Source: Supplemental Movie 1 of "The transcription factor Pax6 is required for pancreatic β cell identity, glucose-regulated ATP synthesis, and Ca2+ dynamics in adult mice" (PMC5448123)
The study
The authors delete Pax6 in β cells of adult mice with a tamoxifen-inducible Pdx1CreERT driver (Cre+). They compare isolated islets with those of tamoxifen-treated littermates lacking Cre (Cre-).

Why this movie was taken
It appears to belong to the ATP/ADP imaging of intact isolated islets. Islets were infected for 48 h with an adenovirus encoding Perceval, a cytosolic ATP/ADP sensor expressed largely in β cells, and filmed by spinning disc confocal microscopy (491 nm excitation, 525/50 nm emission). Greyscale, single panel, several islets in view; a brighter signal reports a higher ATP/ADP ratio. The stated rate is 0.2 Hz (one frame per 5 s); no clock or scale bar is visible in the frames shown. Labels G3 and G17 presumably mean 3 and 17 mM glucose, although the text describes 11 mM for this experiment. Genotype is not labelled; from the movie order it is probably the Cre- control. Identification by order and appearance is not certain.

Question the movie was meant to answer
Does the ATP/ADP signal in islet cells change when the glucose concentration is changed, and if so, when and in which cells?

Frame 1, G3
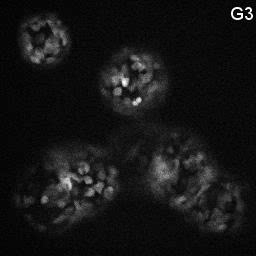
These intact islets are clusters of endocrine cells, mostly β cells, that match insulin release to blood glucose. In β cells generally, glucose enters through GLUT transporters and is phosphorylated by glucokinase, whose low affinity makes metabolic flux track glucose. Glycolysis and mitochondria then raise cytosolic ATP/ADP, which closes K-ATP channels, depolarises the membrane, opens voltage-gated calcium channels and triggers insulin granule exocytosis. Perceval reports the ATP/ADP step, and the coming move from low to high glucose (presumably 3 to 17 mM) tests whether these cells can raise it.

At G3 the β cells should be in their basal state, with little glucokinase flux and enough K-ATP channels open to keep the membrane near −68 mV, as in dispersed mouse β cells at 3 mM glucose (PMC3400633); neither is measured here. Five islets carry a modest signal: a small isolated one, a central one, one containing a branched bright cell, and two that touch. The sensor is therefore expressed before stimulation, and adenoviral Perceval is found mainly in β cells of mouse islets (PMC4042069). Cells differ greatly: a few in the central islet and the branched cell with its neighbours far outshine the rest. This could mean higher resting ATP/ADP, but uneven viral expression, or stressed cells, could produce it too, since a single-wavelength signal also scales with sensor amount. Dark gaps probably hold uninfected cells, non-β cells or former vessel spaces. Each cell's change from its own baseline will therefore be more informative than its brightness now.

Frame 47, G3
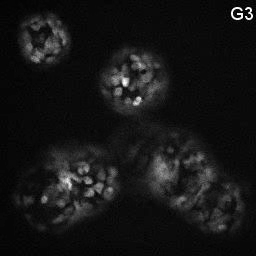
The β cells hold a nearly steady cytosolic ATP/ADP ratio in low glucose: over almost four minutes at the stated frame rate, Perceval signal in every islet stays within about 4% of its average. ATP production and use therefore appear roughly balanced, as expected when glucokinase flux is low. All five islets do share one shallow dip of about 3%, and they recover from it by the end. These islets are not one electrically coupled tissue, so a common external cause (solution flow, temperature, illumination or focus) is more likely than a metabolic oscillation. The slight changes in outline in the central islet, including its bright lower pair of cells, fit small shifts in position or focus.

The same cells stay brightest throughout, in both the central islet and the one with the branched cell, so their brightness is not a passing metabolic burst. That leaves lasting differences, probably in sensor amount or possibly in resting ATP/ADP, which this signal cannot separate. With no progressive bleaching so far, a sustained rise clearly larger than these few percent could be credited to the cells.

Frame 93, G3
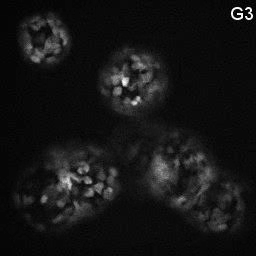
The β cells remain in their low-glucose state, but Perceval signal is no longer quite level. It first creeps about 3% above the G3 average, then falls in all five islets over roughly the last two minutes, ending about 4% below that average and still declining. If this reports metabolism, ATP use is slightly outrunning supply from the limited glucose and the cells' own fuels. A shared outside influence, such as a change in flow, temperature or focus, is more likely, because separate islets fall together and some begin to shift slightly over the same minutes. Cytosolic pH could also contribute.

Within each islet, no wave crosses and the same cells remain brightest. The undulation is therefore not the slow oscillation, coordinated through gap junctions within an islet, that islets can show in stimulating glucose. The bright pair low in the central islet changes outline again and its outer member dims more than its neighbours, which fits a small shift through the focal plane.

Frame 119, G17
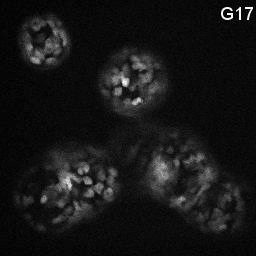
The β cells have been switched to high glucose and their cytosolic ATP/ADP ratio has begun to rise. Perceval signal reached a low, about 5% under the G3 average, shortly before the label changed to G17, then turned upward in all five islets. By a minute and a half after the label (at the stated rate) it is about 4% above the G3 average, or 9% above the low point. The turn fits glucose entering the cells and raising flux through glucokinase, glycolysis and mitochondria.

The islets do not move in step. The small isolated islet leads, already about 7% above its G3 level, and the larger of the two touching islets is close behind. The central islet and the smaller touching islet have only regained their G3 level. Differences in when fresh solution arrives, or in how quickly glucose diffuses into an avascular islet, could explain that order, as could differences in the cells. Early glucose phosphorylation uses ATP and could in principle lower the ratio first. However, the fall began before the label changed, so it can be tied to glucose only if the label lags delivery.

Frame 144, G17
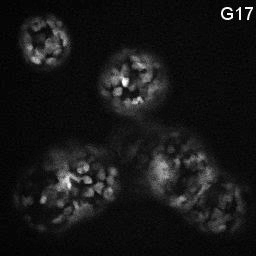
The β cells are now raising cytosolic ATP/ADP quickly and broadly. About three and a half minutes after the label changed to G17 (at the stated rate), Perceval signal is roughly 11% above the G3 average. It is up in every islet, from about 7% in the smaller touching islet to 15% in the small isolated one. The steepest part of the rise falls in this interval, as expected once glucose reaches the cells and mitochondrial ATP production outpaces use. In dispersed mouse β cells given the same step, ATP/ADP also rises rapidly, before the membrane depolarises (PMC3400633).

The response is uneven. About half of the cells that can be followed have gained more than 10%, including the branched bright cell and cells along one edge of the small isolated islet, while the rest have changed less or not at all. Small movements are superimposed: the low pair in the central islet changes outline, and one ring-shaped profile near the branched cell resolves into two lobes, probably two cells. Focus is unlikely to be the main cause, because the larger touching islet hardly moves or changes sharpness and still brightens, and the empty space around the islets does not.

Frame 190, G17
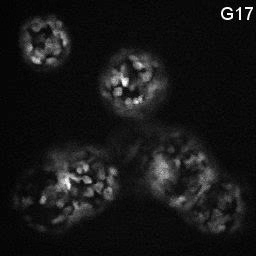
The β cells keep raising cytosolic ATP/ADP, but the climb is slowing toward a plateau. Roughly seven minutes after the label changed to G17 at the stated rate, Perceval signal averages about 14% above G3, having gained only a few percent since the steep phase. The small isolated islet, which led, has levelled off at about 19%; the others are still creeping upward. This slowing is what a new balance would look like, with faster ATP production matched by faster use, although sensor saturation would flatten the curve in the same way.

About two-thirds of the cells that can be followed are now more than 10% above their own G3 level. In dispersed mouse β cells, calcium entry causes a transient ATP/ADP trough before a second rise (PMC3400633). No such trough shows in any whole islet here, but unsynchronised dips in single cells could average out. In the central islet, the dim cell at one end of the low row has brightened by about 30%, while the bright outermost cell has only returned to its G3 level. Slow movement through the focal plane probably adds to that contrast, and cell swelling cannot be excluded.

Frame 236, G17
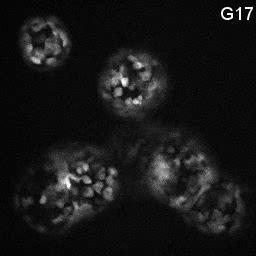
The β cells are sustaining the higher cytosolic ATP/ADP ratio they reached in high glucose. About eleven minutes after the label changed to G17 at the stated rate, Perceval signal averages about 15% above G3 and has moved by only about one percent since the previous view. The small isolated islet has slipped very slightly from its peak, while the central islet and the one with the branched cell still edge upward. About 70% of the cells that can be followed are more than 10% above their own baseline. The fuller look of the rounded cells at the edge of the branched cell's islet fits this gain, with some focus change.

The size is plausible: in intact mouse islets stepped from 3 to 17 mM glucose and imaged with Perceval, the rise was also modest, with superimposed oscillations, and just under half of the imaged cell population responded (PMC4042069). No clear oscillation appears here at the level of a whole islet. Cells may be cycling out of phase, or metabolic output may simply be steady. Sustained rather than transient ATP/ADP would be expected to keep K-ATP channels closed, though neither channels nor calcium are measured.

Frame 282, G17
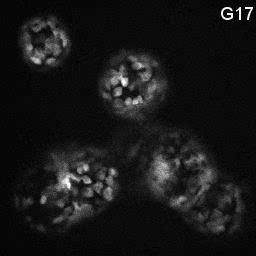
The β cells hold their raised cytosolic ATP/ADP ratio, now roughly fifteen minutes after the label changed to G17 at the stated rate. Perceval signal averages about 16% above G3. It is flat in the small isolated islet and still climbs by a percent or two in the central islet and the one with the branched cell. Such a slow late climb could be continuing adjustment of mitochondrial output, or cells settling into the focal plane. In the central islet, the formerly dim end of the low row is now nearly 50% brighter than in G3 while the row's other end is unchanged, a mixture that fits movement added to a metabolic rise.

Even a modest rise matters for excitability. In dispersed mouse β cells, the early ATP/ADP rise after the same glucose step went with a drop in membrane conductance from about 0.43 to 0.09 nS/pF, attributed to K-ATP closure (PMC3400633). These cells would probably be depolarised and taking up calcium by now, but this movie reports neither.

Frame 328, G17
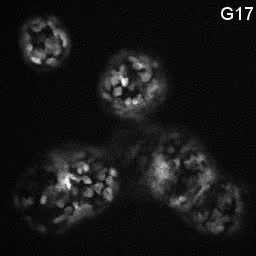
The β cells are on a plateau: nearly twenty minutes after the label changed to G17 at the stated rate, Perceval signal averages about 17% above G3 and no islet has changed by more than about one percent in this interval. Faster ATP production is evidently being matched by faster use, or the sensor has little range left; the original Perceval saturates at low ATP:ADP ratios (PMC7664465). No pulse or wave passes between cells.

The clearest local change is in the central islet's low row, where the outermost end dims by about 12% and breaks into smaller bodies. The adjacent cell stays bright, the opposite end brightens further, and the row's total signal holds level. That redistribution fits movement through the focal plane better than a fall in one cell's ATP/ADP.

Slow bleaching, if present, is too small to pull the plateau down. The sustained gain shows that the sensor can report an increase in these cells, but no mitochondrial inhibitor has been added to show how far the signal can fall.

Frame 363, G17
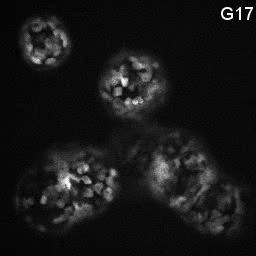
The β cells still hold their raised cytosolic ATP/ADP ratio at the end, about 22 minutes after the label changed to G17 at the stated rate. Perceval signal averages about 17% above G3, from about 11% in the smaller touching islet to 18% in the small isolated one, with no late decline. A sustained rise of this kind is what β cells would need to keep K-ATP channels closed through a long glucose stimulus.

In the central islet, the outermost end of the low row regains its earlier brightness as small, distinct bodies, so its dimming was not a lasting loss of ATP/ADP. Around it, most cells are above their own baseline, but a few have sagged from a mid-stimulus peak and others have kept climbing. These divergent drifts could be metabolic differences between cells or small movements.

β cells in mouse islets are coupled by connexin 36 gap junctions, which help synchronise their electrical activity and, in other studies, their slow metabolic oscillations. The plateaus here vary by well under one percent at the whole-islet level, so any rhythm must be weak or out of phase between cells.

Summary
Β cells turn blood glucose into insulin release. In β cells generally, glucokinase sets glycolytic flux, mitochondria raise cytosolic ATP/ADP, K-ATP channels close, and calcium entry triggers secretion. Perceval reports only the ATP/ADP step here. In G3 the β cells held a nearly level signal, with large, lasting differences between cells and small undulations of 3–5% shared by all islets, the last a dip that began before the label changed. After the change to G17, all five islets brightened. The rise began around the label change, was steepest between about one and four minutes (stated rate), slowed by seven, and reached a plateau about 17% above the G3 average (11–18% by islet) that lasted to the end. The small isolated islet led and the central islet lagged by about a minute. No wave or slow oscillation was evident at whole-islet level. Small movements altered some cell outlines, but the islet that moved least rose too, and the empty surroundings did not.

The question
Yes: the ATP/ADP signal rises when glucose is raised, within the first minutes, in every islet and in most cells. About 70% of the cells that could be followed ended more than 10% above their own baseline; only a few fell, and some very bright cells barely changed, which may reflect sensor or display saturation as much as metabolism. A modest, uneven rise matches Perceval work in intact mouse islets given the same 3 to 17 mM step (PMC4042069). The paper's other movie with the same G3 and G17 labels shows no comparable rise, so this one behaves as a glucose-responsive control would. That supports, but does not prove, the Cre- identification. The exact ATP/ADP change is unknown, because the signal is single-wavelength, without pH correction or a mitochondrial inhibitor to set its floor.

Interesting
1. Uneven responders: brightness rank was largely preserved, but gains ranged from none to more than 50%. Some β cells may have higher glucose flux; focus and sensor saturation could also contribute. I am moderately confident that part is biological. PercevalHR with a co-expressed reference protein, pH control and z-stacks would test it.

2. The dip before the rise: all islets fell 7–10% from their G3 peak over about two and a half minutes, starting before the label changed. A flow, temperature or focus disturbance is likeliest; early ATP use by glucose phosphorylation would require the label to lag delivery. My confidence is low. A dye in the new solution and a sham solution change would separate these.

3. A branched bright cell beside the cluster of rounded cells: its extension toward neighbours persists, and its signal rose by about 25%. It could be an elongated β cell, overlapping cells, or an infected δ cell, most of which are elongated and bear filopodia-like processes (PMC6697679). My confidence is low. A z-stack followed by insulin and somatostatin staining of the same islet would identify it.

